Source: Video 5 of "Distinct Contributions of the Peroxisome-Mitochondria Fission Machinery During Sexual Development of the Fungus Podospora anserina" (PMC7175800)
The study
The authors delete the gene for FIS1 or DNM1, proteins known from other organisms to act in the division of mitochondria and peroxisomes, and follow both organelles in growing hyphae and during sexual development of this filamentous fungus.

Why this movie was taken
It gives a detailed view of mitochondria in the apical region of a living Δfis1 hypha (FIS1 gene deleted); the caption says it is a magnification of a hypha from another movie. Mitochondria carry mCherry fused to a mitochondrial targeting signal (MTS-mCherry, red). Left panel: MTS-mCherry alone. Right panel: the same field merged with bright field. Confocal live imaging at 27°C of a colony grown for 24 h on M2 agarose. The printed clock is in min:sec and runs from 0 to 05:01, over about 238 frames. Scale bar 5 µm. The hyphal tip is at the left in the first frame. Vacuoles are described in the paper as accumulating behind the apical region.

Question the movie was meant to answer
What shapes do mitochondria take in a hypha lacking FIS1, and how do those shapes change over time?

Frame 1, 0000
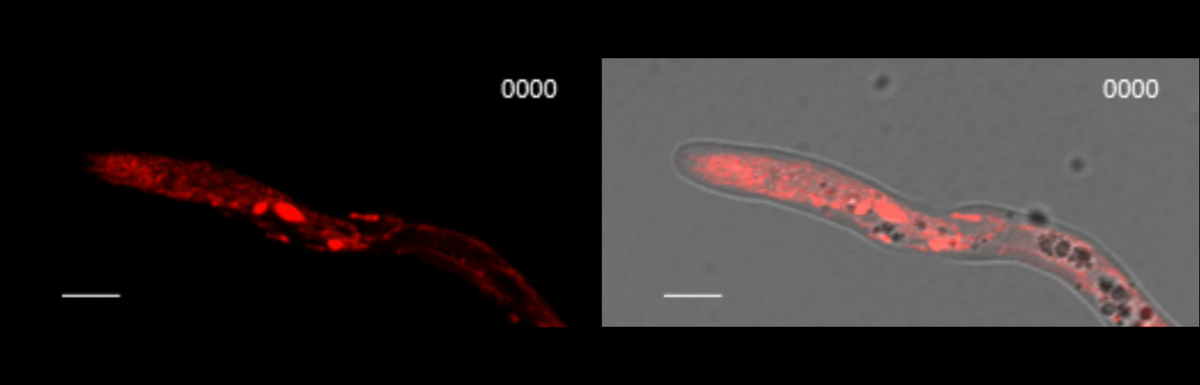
A hypha of *Podospora* grows at its tip, where vesicles carried along the cytoskeleton deliver new membrane and wall, while mitochondria are drawn forward behind the tip, probably to supply ATP and metabolites. Mitochondrial shape normally reflects a balance between fusion and division. In budding yeast, Fis1 in the outer membrane helps recruit the dynamin Dnm1, which assembles around the tubule and constricts it. This hypha lacks FIS1, so the movie asks what shapes mitochondria take when that recruitment step is missing, and whether they can still remodel. MTS-mCherry reports the mitochondrial matrix.

At the start, mitochondria crowd the apical region as a dense mesh of fine, overlapping threads, too tightly packed to tell whether they form one continuous network. They stop just short of the extreme apex, leaving a clear zone where secretory vesicles probably gather. Behind this mesh sit two swollen, intensely labelled bodies, the larger about 2.5 µm long, with shorter bright rods nearby. Farther back, thin mitochondria run lengthwise past dark, rounded structures, probably vacuoles. The large bodies could be dilated mitochondria that failed to divide, or tight clumps of tubules; their saturated signal hides internal structure. One frame cannot separate these possibilities, or show that FIS1 loss caused them.

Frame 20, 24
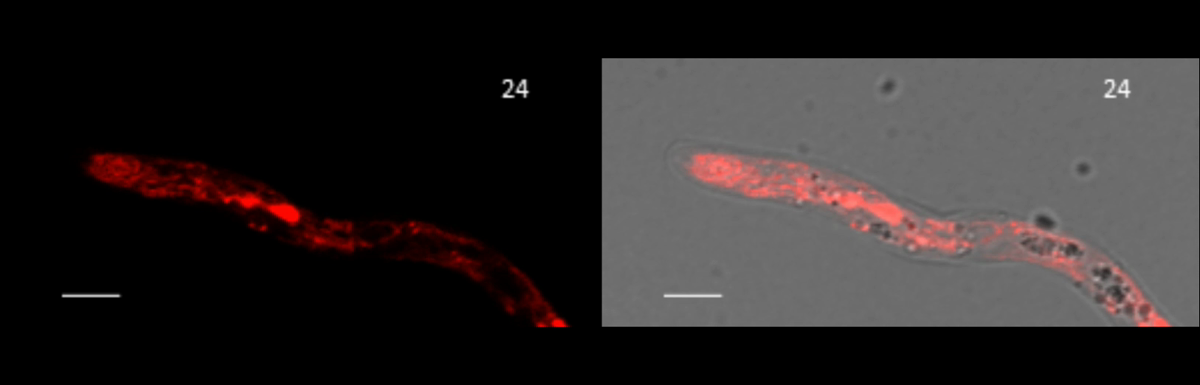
The Δfis1 hypha is extending: its tip advances roughly 1.3 µm in 24 s against fixed particles in the medium, so secretion and wall-building proceed without FIS1 while its mitochondria remodel within seconds. The two swollen bodies, separated at first by a dim gap, become linked by a bright bridge within about 5 s; the bridge dims almost to its starting level by about 18 s, then partly recovers. The smaller body meanwhile elongates into a chain reaching toward the tip. This could be fusion, a thin existing connection filling with matrix, or overlap in projection; the flickering makes fusion hard to claim. The larger body keeps its size, so it is a stable structure. The compact bright spot farther back spreads into tangled threads, which suggests that some bright masses are clustered or reversibly swollen tubules.

Beside small dark granules, probably vacuoles, a short rod resolves into two beads about 1 µm apart. It may be dividing without FIS1, or only constricting, with a link too dim to see. Mitochondria also gather into a denser rounded cap near the apex, leaving looser lengthwise strands behind, although a slight focus change could add to this.

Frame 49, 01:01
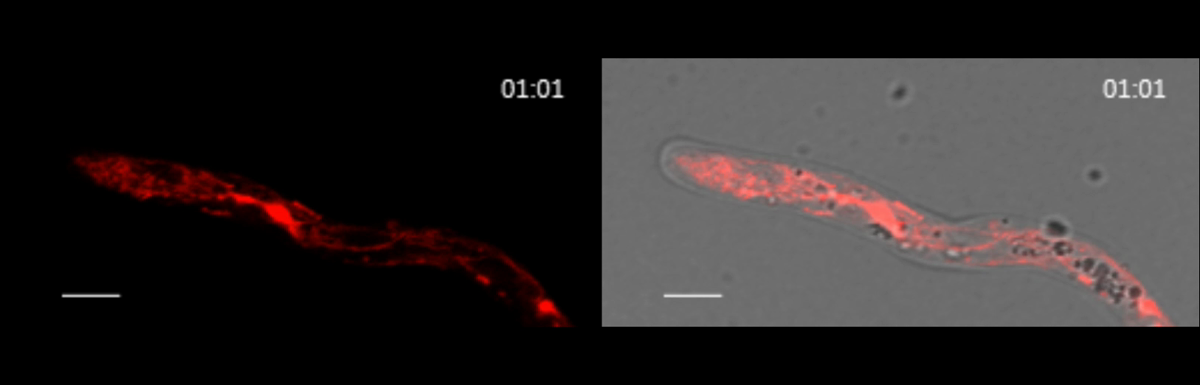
The hypha keeps extending: against fixed particles in the medium, its tip advances roughly 1.7 µm. The large mitochondrial body keeps its distance behind the apex and another bright body moves into view from the rear, so the contents are travelling forward with the tip, probably by cytoplasmic flow plus cytoskeletal transport. At the front, the mitochondrial mesh changes from a blunt cap to a tapered bundle.

The large body is more plastic than I described: it stretches at 30 s, rounds up by about 40 s, then draws out a tail toward the rear by 01:01. Its forward link again dims around 36 s before thickening. Such reversible deformation fits a swollen compartment being pulled, although rotation or overlapping tubules could look similar.

The two beads beside the vacuoles give way to a single rod, then a thin thread. This weakens the case for division; transient constriction is simpler, though rapid refusion remains possible.

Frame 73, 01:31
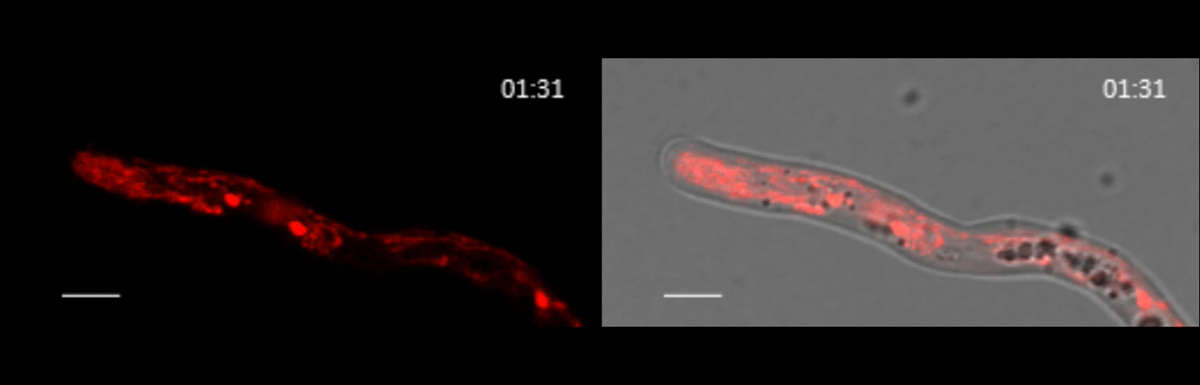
The swollen mitochondrial body loses its link to the forward chain: the bridge thins by 01:06, is gone by 01:11, and the gap stays open while the chain shortens into a compact blob. This could be separation without FIS1, by pulling or by Dnm1 recruited another way, but a thin tether could persist unseen. At the body's rear, the tail becomes a distinct bead by 01:11, blends back in by 01:21, then re-emerges at about 01:25 and stands clear by 01:29, so that connection remains ambiguous.

At 01:31 the large body has not dissolved; a focus shift, also evident in the sharper wall outline, leaves it as a haze. Two compact, rounded bodies about 1.2-1.4 µm across now sharpen. The forward one lies where the chain's blob was, and the rear one, beside looped tubules, continues from the re-emerged bead, so neither is newly formed. They lie at a different depth from the large body, so part of the bead's merging with it was probably overlap.

Thin threads still fill the apex, while the tip advances about 1 µm, so growth continues alongside these abnormal-looking shapes.

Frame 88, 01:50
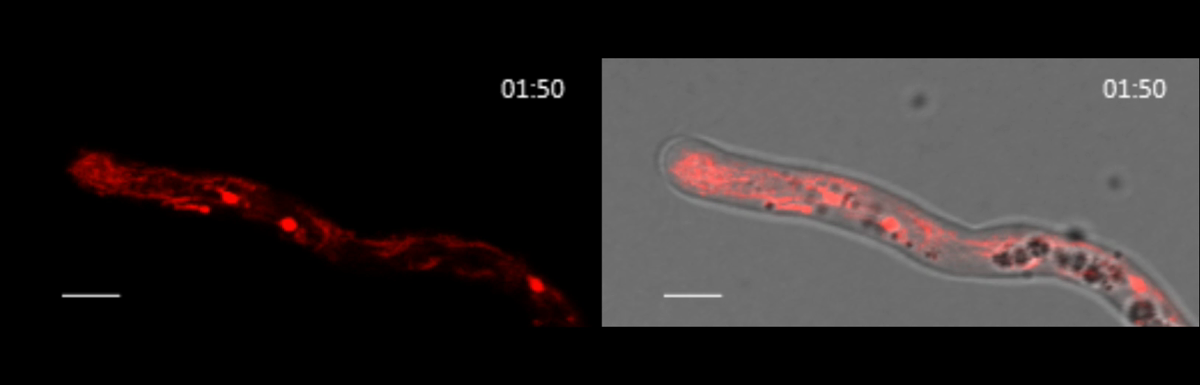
The tip keeps extending, advancing about 1 µm against the medium's particles (roughly 3 µm/min), while the mitochondria inside change shape at different rates. The forward swollen body stretches lengthwise by 01:41, becomes rounder by 01:44, then draws out an arm that appears to join a thin thread ahead of it by 01:50. It may be a dilation along a tubule, pulled by cytoskeletal motors or flow, although a thread passing over it would look the same. The rearward body stays compact and round but travels about 1.5 µm, faster than the tip, so the two bodies come about half a micrometre closer, mostly after 01:42. Smooth cytoplasmic flow alone explains that less easily.

Below the forward body, a lumpy mitochondrion becomes a thin, straight rod with a bulb at its rear end, showing that swollen and tubular segments may belong to one organelle. The large body's haze fades, probably as it leaves focus. No clear division occurs.

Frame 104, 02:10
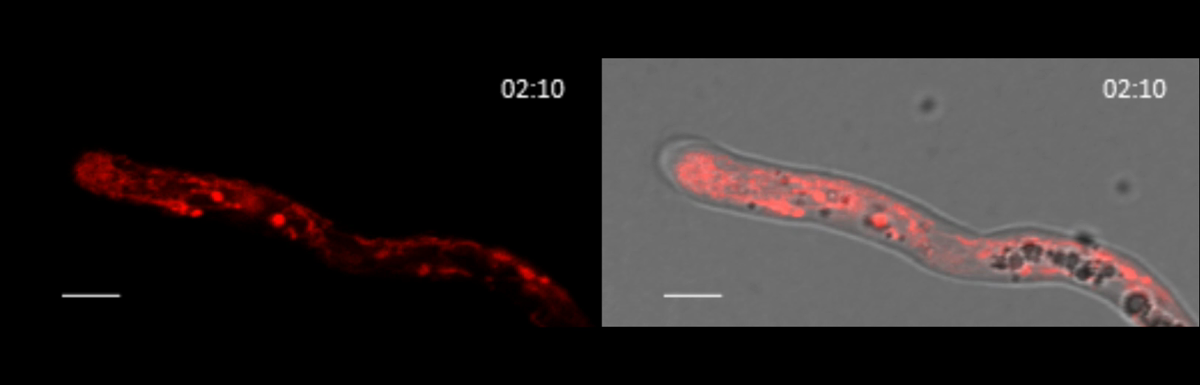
Individual mitochondria are now being moved semi-independently through the growing hypha. The forward swollen body gains nearly 1 µm on the tip between 01:50 and 01:56 as its forward arm fades and it rounds up, then slows. The rearward body advances more steadily, so their gap widens before partly closing. Such a spurt, faster than its neighbour, suggests pulling along a cytoskeletal track or recoil of a stretched tubule. By 02:07 the forward body has drawn out another arm toward the tip, supporting a plastic dilation on a tubule, though overlap is still possible.

The bulb on the thin rod below fades by 02:00, as the rod becomes a thicker, lumpy bundle, and reappears by 02:10; matrix swelling may shift along a tubule.

At 02:10 the focus changes. A haze returns between the two bodies, so the large one probably never dissolved, and the bright body beside the vacuoles appears as smaller pieces. That cannot be counted as division. The tip advances about 0.8 µm.

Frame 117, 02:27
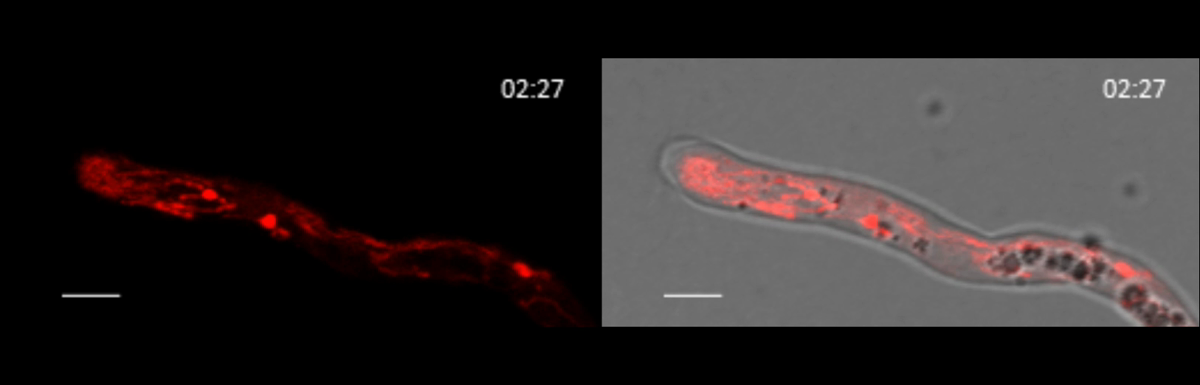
Mitochondria here look like swollen segments strung on fine tubules, rather than separate spheres. By 02:22 the forward body bears a thin arm toward the tip and a beaded tail behind. By 02:27 the tail appears to curve into a thread running back toward the lumpy mitochondrion below, outlining most of a loop. Loops are expected if tubule ends fuse and division is weak, but the focal plane shifts here, so this loop may have been revealed rather than formed, and crossing tubules could mimic it. The bulb on the lower mitochondrion dims by 02:27.

The rearward body changes from round to broader and wedge-shaped from 02:22, near a small curled tubule; its growth could be swelling, fusion or better focus. The large body's haze brightens until 02:15, then fades, again fitting depth changes. Beside the vacuoles, the smaller pieces become one dominant bright body, further arguing against division at 02:10.

The tip advances about 0.6 µm, while both swollen bodies travel roughly twice as far, so active transport or tension still adds to bulk movement.

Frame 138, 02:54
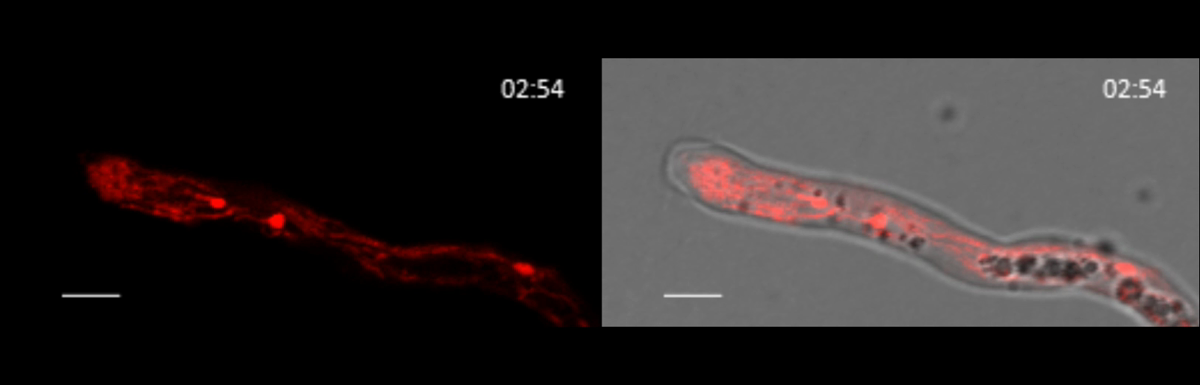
Mitochondria in this Δfis1 hypha hold a longer-lived arrangement while cytoplasm moves forward. The loop I was unsure of is visible in most views to 02:54 and travels with the forward swollen body, dimming only when focus softens. That favours a lasting association between body, rear tail and lower mitochondrion over a chance crossing, although continuous matrix is unproven. Two arms point toward the tip at 02:27 and again at 02:45, as expected if the body sits at a tubule branch point.

The rearward body stays broad and pointed until about 02:45, its forward end drawn into a thin thread that reaches toward the loop, then becomes rounder by 02:54. Such a taper suggests that it too is a dilation on a tubule under tension, although a thread passing in front would look similar. No division is evident.

The tip advances about 0.7 µm and its dome is becoming blunt, while mitochondria now stop about 2.5 µm short of it. Both bodies move no farther than the tip, so their earlier lead was temporary. The large vacuole advances about 1.5 µm, fitting bulk cytoplasmic movement combined with organelle-specific pulling or drag.

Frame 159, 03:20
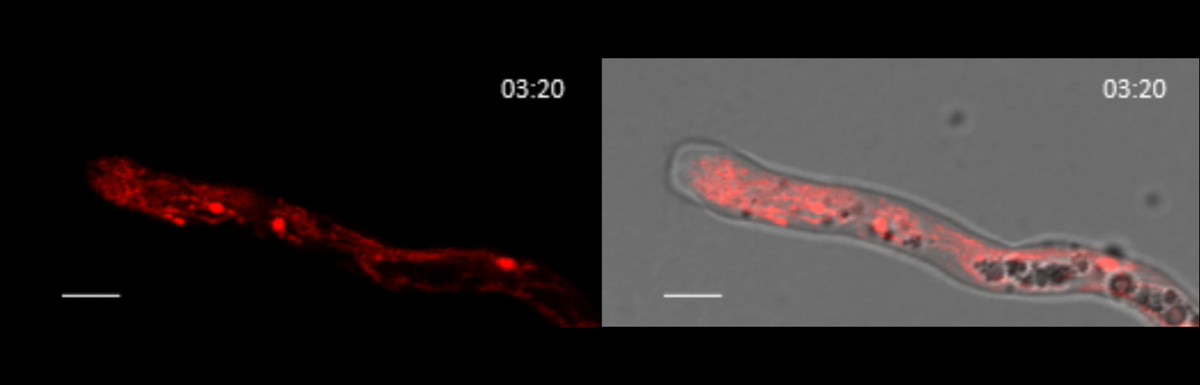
The growing apex is losing its dome: by 03:20 its front is flat, about 4.7 µm wide just behind the edge, and mitochondria lag nearly 3 µm behind it. Growth has spread from one point across the whole front, perhaps as the vesicle supply loses its central focus, although no vesicle marker shows this. MTS-mCherry falls in the first 5 µm but not farther back, so the apical mesh is being left behind or is withdrawing; a tilt out of focus could add to this.

Behind it, mitochondrial connections vary in visibility, but the overall arrangement persists. At 02:57 the loop is at its clearest, with two arms leaving the forward swollen body and a tail trailing behind, which strengthens the branch-point reading. By 03:03 a bulb reforms on the lower mitochondrion and its link to the loop dims, while one arm ends in a small bead. By 03:20 bead and body look separate and the loop is fainter. With focus also changing, I would not call this division.

The tip advances about 0.6 µm, both forward bodies 0.6-0.9 µm, and the bright body beside the vacuoles over 2 µm, outpacing the nearby large vacuole by nearly 1 µm; cytoskeletal pulling or uneven flow around the crowded vacuoles probably contributes.

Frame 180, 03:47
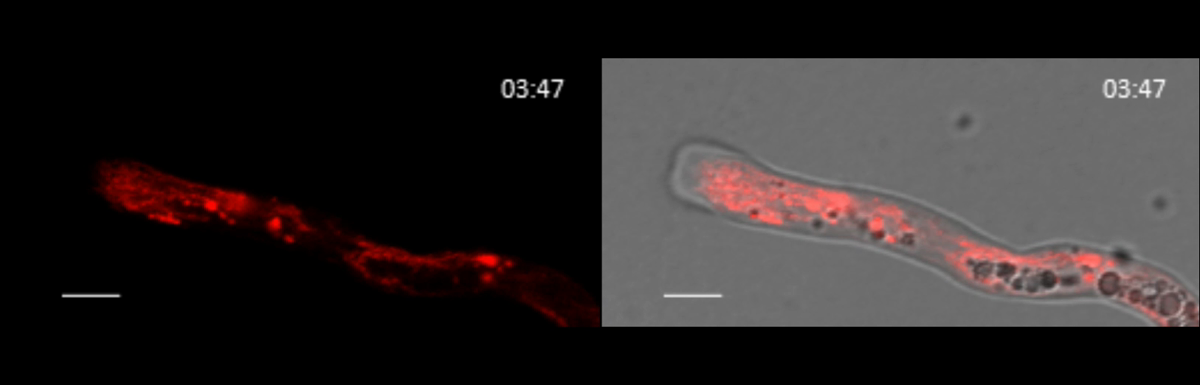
The apex is now square-fronted, with two rounded corners and hardly any bulge between them, so expansion has probably shifted from the centre toward the edges. The mitochondria-free zone behind it reaches about 3.5 µm.

Mitochondria farther back keep their dilations and fine threads as they are carried forward, so the swollen and tubular parts probably belong to the same beaded tubules. The small bead ahead of the forward body, which I said looked separate, stays about 2 µm from it, with threads and a fainter bead between them. That favours a tether over division. Behind the body, the tail resolves into beads by 03:33 and keeps them to 03:47.

From 03:33 the tail points rearward, apart from the thread to the lower mitochondrion, so my loop has opened or was partly overlap. Threads beside the rearward body begin to curve around a dark space about 1 µm wide, probably a small vacuole. A haze behind the forward body after 03:43 is probably the deep large body nearing focus.

The tip advances about 0.7 µm, the two forward bodies about 1 µm, and the large vacuole nearly 2 µm. The bright body beside it moves slightly farther, again suggesting uneven flow plus active pulling. Its extra pieces at 03:47 coincide with refocusing, so they do not establish division.

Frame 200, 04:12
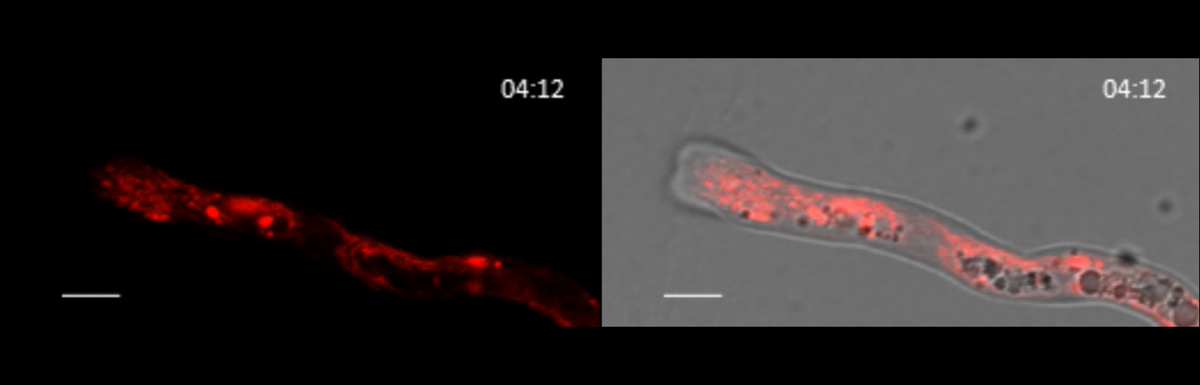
The apex has begun to split: a shallow notch divides its front into two lobes by 04:12, and the tip is now about 6 µm wide. In Neurospora on agar, apical branching follows withdrawal of cytoplasm from the apex and loss of the Spitzenkörper, the tip's vesicle cluster (PMC6613077). Mitochondria here also stay 3.5-4 µm behind the front, but no vesicle marker shows the Spitzenkörper.

The large swollen body, apparently the one seen early in the movie, re-emerges as a smooth, blurred mass behind the forward body. If so, it has persisted without FIS1, though I could not track it continuously, and its blur makes its length, 3-5 µm, unreliable. It seems to touch the forward body at 04:04 but is separate by 04:09, more likely overlap than fusion followed by division. The forward body's beaded tail becomes a continuous curved thread by 03:51, supporting reversible beading of one tubule over division. Beside the rearward body, threads nearly encircle the dark space.

The tip advances about 0.6 µm and the forward body less, but the rearward body travels about 1.4 µm, closing on it. Neighbouring mitochondria therefore experience different forces, probably motors, tethers or local flow. The large vacuole now outpaces the bright body beside it, weakening steady active pulling.

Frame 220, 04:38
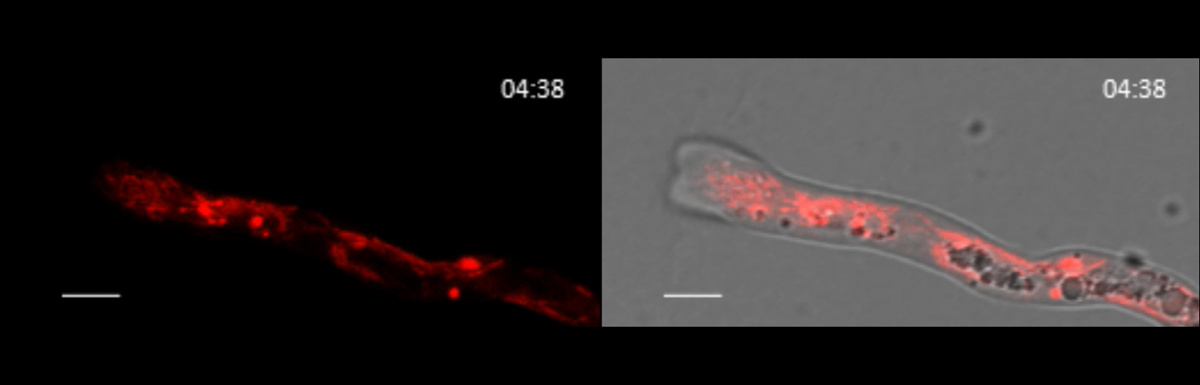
The split apex deepens into two distinct lobes by 04:38, about 6.5 µm across, while the mitochondrial mesh stays about 4 µm behind and grows sparser. Both lobes are probably future branch tips, although neither yet contains visible mitochondria.

The forward swollen mitochondrion turns from a compact body into a branched node, so swollen segments remain plastic without FIS1. It stretches obliquely by 04:21, with a separate thread lying alongside it by 04:29, and by 04:38 several short arms radiate from it. This strengthens the branch-point reading, with tubules probably pulled in different directions, but the neighbouring thread may have fused with it or merely crossed it. The giant mass spreads into a dim haze, more likely by leaving focus than by dispersing.

Mitochondria farther back flank the vacuole cluster as lengthwise strands, presumably because vacuoles fill the hypha's centre. The small round mitochondrion that sharpens there by 04:21 was already compact and bright around 03:57 and only dimmed near 04:12, so it returned to focus and is not a division product.

The tip advances about 0.5 µm, both forward bodies about 1.3 µm, and the large vacuole about 2 µm, with the small round mitochondrion at least keeping pace; this suggests shared flow. The larger bright body lags again, perhaps tethered.

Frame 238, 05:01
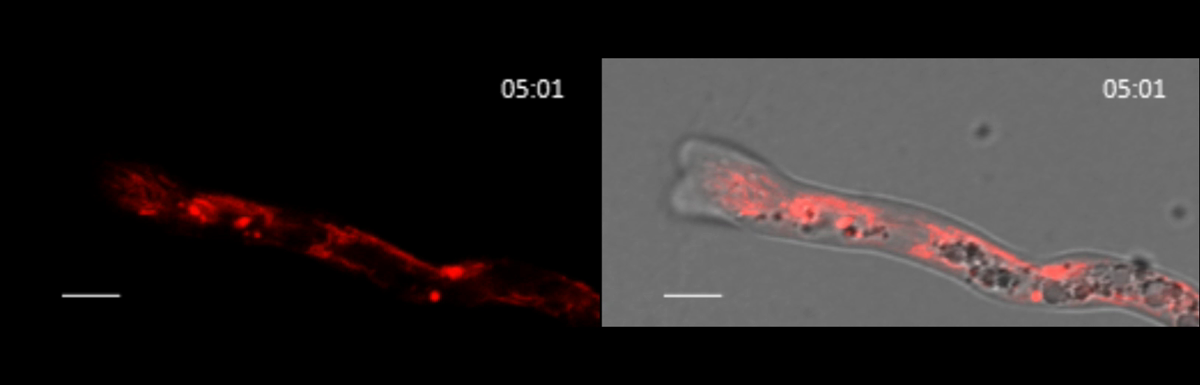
The hypha ends the movie with a forked apex: the notch is nearly 1 µm deep and the front about 7 µm wide, so the tip is probably dividing into two branches. Mitochondria have hardly entered the lobes, and the sparse mesh lies about 4 µm behind them.

The rearward body stretches from round to oblique oval by 04:57, while the threads that already curved around the dark space beside it open below by 05:01. A second faint bead then appears beneath the body; with no visible pinching from the first, it need not be a division product. At the front of the vacuole cluster, the two flanking strands are joined again by a crosswise thread from about 04:53, as they seemed to be around 04:00. Either a connection re-forms or threads cross there.

The tip advances about 0.5 µm and the large vacuole and small round mitochondrion about 2.3 µm. The bright body nearly keeps pace, weakening my idea that it is tethered.

Overall, threads, beads and giant bodies coexist and deform within seconds, without one unambiguous division. Attributing these shapes to FIS1 loss requires comparison with wild type.

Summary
Podospora extends its hypha by adding membrane and wall at the tip while organelles move forward behind it. In this Δfis1 hypha, MTS-mCherry shows fine mitochondrial threads coexisting with swollen bodies, up to about 3 µm long, that stretch, bead and round up within seconds. The apex starts as a dense mesh ahead of two swollen bodies (0000). The link between those bodies is lost from view by 01:11, and smaller rounded bodies lie in focus by 01:31. One carries thin arms and a tail from 02:22, the tail beads and smooths again (03:33-03:51), and by 04:38 the body resembles a branched node.

The tip advances 9-10 µm, slowing from about 3 to about 1.3 µm/min. Its rounded dome turns blunt (02:54), flat (03:20-03:47), notched (04:12) and clearly two-lobed (05:01), so the apex is probably splitting into two branches. Mitochondria stay behind while this happens, and vacuoles advance faster than the tip.

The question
The movie answers this partly. Without FIS1, mitochondria appear as an apical mesh (0000), threads beside compact bodies (01:31), a swollen body with tubules (02:27), beaded chains (03:47) and strands flanking vacuoles (05:01). They change by stretching, rounding, reversible beading and shifting connections; swollen forms persist throughout, although individual bodies could not always be followed. I saw no unambiguous division or fusion, because focus shifts and overlapping tubules mimic both. Division without FIS1 therefore remains possible. One hypha alone cannot show that FIS1 loss caused these shapes. The paper's wild-type Movie 1, with a different mitochondrial marker, shows slender tubules and no comparable giant bodies, and later work states that loss of FIS1 or DNM1 in Podospora produces large spherical mitochondria and densely packed networks (PMC12427119). Both support the link.

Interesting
First, the apex slows, widens from about 4 to 7 µm just behind its front, and forks (02:54-05:01). In Neurospora on agar, apical branching follows withdrawal of cytoplasm from the apex, retraction and loss of the Spitzenkörper (the tip's vesicle cluster) and reduced extension (PMC6613077). The shape change is clear; two lasting branches are not yet shown. A neighbouring Δfis1 hypha in the same field (Movie 4) keeps a narrow tip until it leaves view, so neither the mutation nor the light alone forces splitting. Longer imaging with FM4-64, in wild type too, would test this.

Second, the mitochondria-free apical zone widens from about 1.3 µm (0000) to about 4 µm (05:01), and MTS-mCherry in the first 5 µm falls by roughly 90% after 02:54 while signal 10-20 µm back holds steady. Bleaching of the whole hypha therefore does not explain it. Mitochondria may withdraw, or fail to follow, as tip polarity reorganizes. Confidence is moderate, because the lobes also leave focus. Z-stacks with a cytosolic marker and labelled actin or microtubules would help.

Third, the front of the visible vacuole cluster closes from about 29 to 24 µm behind the tip (01:31-05:01). Forward flow or motors could drive this, and vacuole expansion could contribute. The approach is fairly clear, its cause is not. Tracking inert particles alongside vacuoles, with cytoskeletal inhibitors, would distinguish them.

